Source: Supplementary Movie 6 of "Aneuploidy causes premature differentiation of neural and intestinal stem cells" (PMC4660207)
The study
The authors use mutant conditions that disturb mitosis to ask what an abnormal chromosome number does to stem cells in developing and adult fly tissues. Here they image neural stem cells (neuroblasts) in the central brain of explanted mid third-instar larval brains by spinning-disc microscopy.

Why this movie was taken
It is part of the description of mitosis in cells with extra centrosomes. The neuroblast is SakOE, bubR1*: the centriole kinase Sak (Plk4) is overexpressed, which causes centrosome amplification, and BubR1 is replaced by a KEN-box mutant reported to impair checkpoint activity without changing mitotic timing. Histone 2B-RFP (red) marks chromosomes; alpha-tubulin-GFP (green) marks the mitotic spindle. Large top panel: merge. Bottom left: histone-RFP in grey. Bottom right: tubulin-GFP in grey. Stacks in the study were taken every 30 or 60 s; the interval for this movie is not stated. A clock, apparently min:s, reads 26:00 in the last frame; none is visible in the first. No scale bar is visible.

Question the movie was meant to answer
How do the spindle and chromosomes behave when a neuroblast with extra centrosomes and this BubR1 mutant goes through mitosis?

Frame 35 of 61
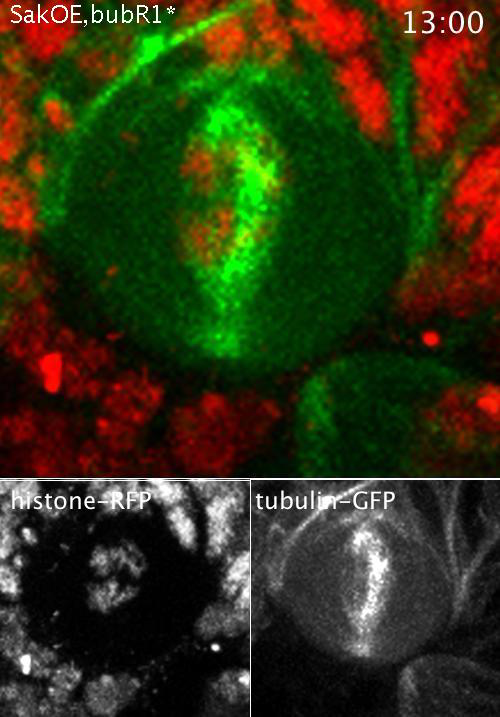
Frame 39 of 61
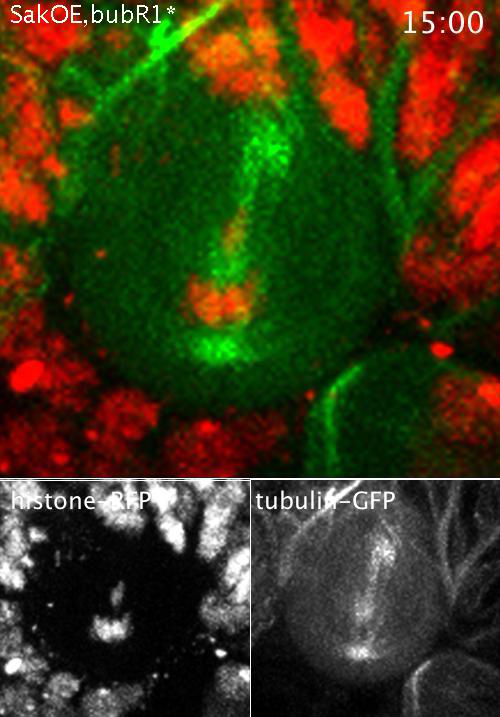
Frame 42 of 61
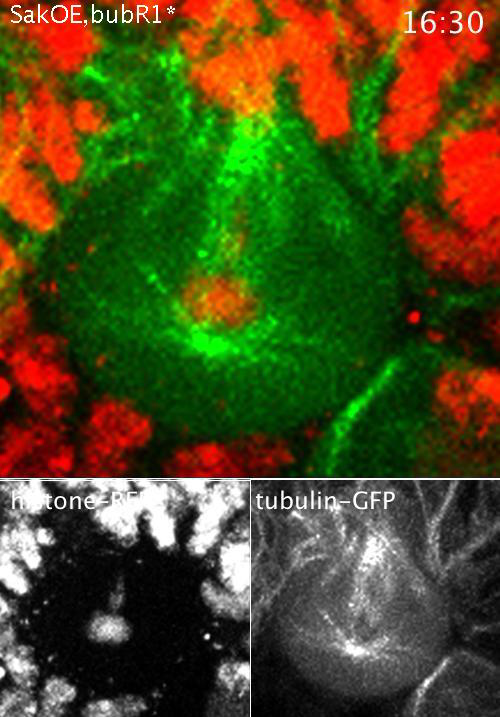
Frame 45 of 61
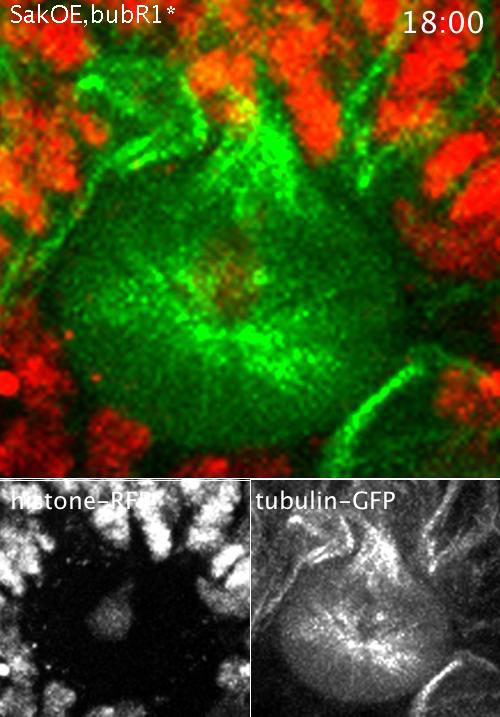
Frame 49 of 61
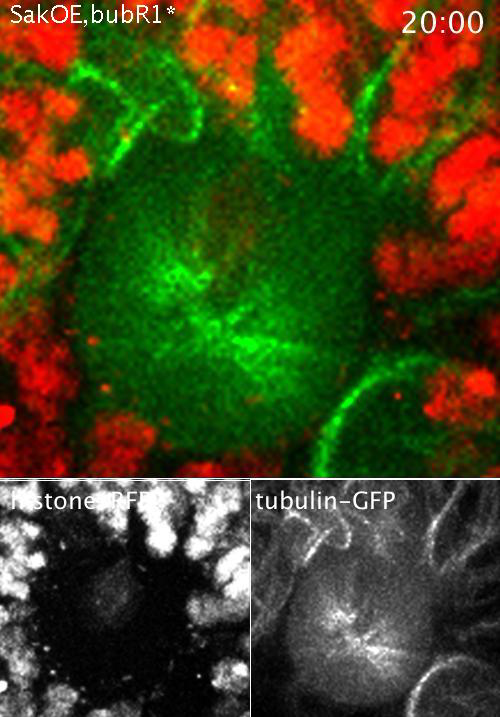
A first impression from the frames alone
A lagging chromatin piece appears to be reabsorbed late, leaving no visible micronucleus. Seen: chromatin still joins the masses on one side at 13:00; two strands trail the neuroblast-side mass at 14:00; one elongated piece stands apart at 15:00-15:30, becomes a tail at 17:00 and a pointed nuclear corner near 19:00-20:00, and is gone by about 20:30. Inference: one strand may resolve quickly and the other slowly, so a segregation error could leave no lasting nuclear sign. Counting micronuclei would then underestimate errors. Established knowledge cited in the earlier notes says acentric fragments in fly neuroblasts usually rejoin nuclei; whether this piece is a fragment or a whole chromatid is unknown.

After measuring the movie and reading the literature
Late chromatin strand merges back into stem-cell nucleus
In this one fly brain stem cell with extra centrosomes, a strand of chromatin left behind during division becomes a tail on the re-forming nucleus and then disappears, with no separate small nucleus seen in the displayed view, much as already known for late chromatin in these cells.

What cannot be tested comes first. The movie has no envelope or centromere marker, no z-stack and no karyotype, so it cannot show whether the strand entered one envelope, what it was, or whether the cell became aneuploid.

What is seen, in one cell, is clear. As this SakOE,bubR1* neuroblast enters anaphase, two histone-labelled strands lie between the chromosome masses (frame 36). One soon merges with the neuroblast-side mass. The other becomes an elongated piece (15:00-16:00), then a tail, then a pointed nuclear corner, and is gone by 20:30.

How separate it was is uncertain. The neck falls to 13-22 grey levels, against 122-136 in the piece and 6-8 in cytoplasm. At low thresholds piece and mass stay one object; only frame 40 separates at intermediate ones. A thin link is likely. The piece is roughly 14% of displayed neuroblast histone, which does not identify it.

The piece stays at about one height while the nucleus grows and its centre moves some 40 pixels towards it; lower neighbours barely shift. The nucleus may reach the piece as much as the piece retracts (inference).

A tailed nucleus appears in 2 of 2 bipolar clips with lagging chromatin, this one and Movie 4, and in 0 of 2 without, wild type and SakOE. Pointedness is 1.25-1.49 here in frames 43-46 and 1.18-1.21 in Movie 4, against at most 1.07 in wild type and 1.14 in SakOE. Against this, frames 47-48 and 50 (1.10-1.13) overlap the controls, the late tail is barely above background, and a cruder shape measure does not separate SakOE. Two cells give no frequency.

No micronucleus is seen by eye in either cell, but the automatic search failed and the view is limited, so a 10% chance of one out of view remains. If the strand rejoined its proper nucleus, nothing was hidden; the delay was corrected. The authors scored lagging directly and used FISH in other genotypes, so micronucleus undercounting does not touch their figures.

The source reports lagging in 28% of such divisions and prints this cell at 13:30 and 25:00, skipping the tail. The behaviour is known: neuroblast trailing arms delay envelope completion (the nearest paper opened), acentrics are reincorporated, and Drosophila retains lagging chromosomes efficiently. What remains new is the genotype, in one cell.

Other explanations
1) Piece left the focal plane as a micronucleus: 10%. For: limited displayed view, faint late nucleus, failed automatic search. Against: it does not vanish in place but passes through tail and corner stages; Movie 4 is alike.
2) An arm always continuous with the mass: the 60% part of the best explanation. For: f39 neck exceeds its control (22 vs p95 14.6) and low-threshold objects stay joined. Against: the f40 neck (13) is near background (6).
3) Normal telophase shape or pulling: 3%. For: a second metric, max radius/equivalent radius, does not separate the groups (SakOE 1.25-1.53, Movie 4 1.19-1.39, this cell 1.23-1.90), as SakOE nuclei are elongated. Against: the semi-major-axis metric corrects for elongation and separates them in f43-46 (1.25-1.49 vs at most 1.14).
4) Drift, bleaching or display artefact: 2%. Lower neighbours shift at most 0.8 px per frame, and neighbours stay bright.
5) Acentric fragment rather than chromatid or arm: cannot be tested; about 20% within the main explanation. No break inducer is used.

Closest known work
Nearest opened: PMC5569077 (opened): in neuroblasts with trailing chromatid arms, Nup107 is absent from the arm until it reaches the mass and envelope completion is delayed. Same cell type and geometry. Differs: long trailing arms without centrosome amplification or a BubR1 mutant, and an envelope marker is used.
PMC8997597 (opened by passages; review): Drosophila retains lagging and broken chromosomes with high efficiency; early fragments rejoin before lamin closes the midzone face, late ones need envelope channels or become micronuclei. Same outcome, with envelope evidence that this movie lacks.
PMC7886193 (opened by passages): I-CreI acentrics in neuroblasts lag and are reincorporated; micronuclei in 24% (4/17). Same fate, but known fragments.
PMC4462941 and PMC7054997: could not be opened. PMC6116970: not tried, title only. PMC8629432: abstract only, lazy kinetochores in anaphase mostly corrected.
Left as new: only the genotype (centrosome amplification with KEN-mutant BubR1), in one cell.

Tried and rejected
First shape segmentation lost WT and SakOE nuclei; rerun with corrected seeds gave usable controls. Max radius/equivalent radius does not separate SakOE from lagging cells and was not used as support. Solidity is lower in this cell (0.78-0.95) but low-contrast noise may cause that. Automatic micronucleus search is uninformative. Cross-frame intensity comparison was dropped because of flicker. Piece fraction is approximate. Several searches missed the Karg/Warecki papers; traced through a reference list, two could not be opened.

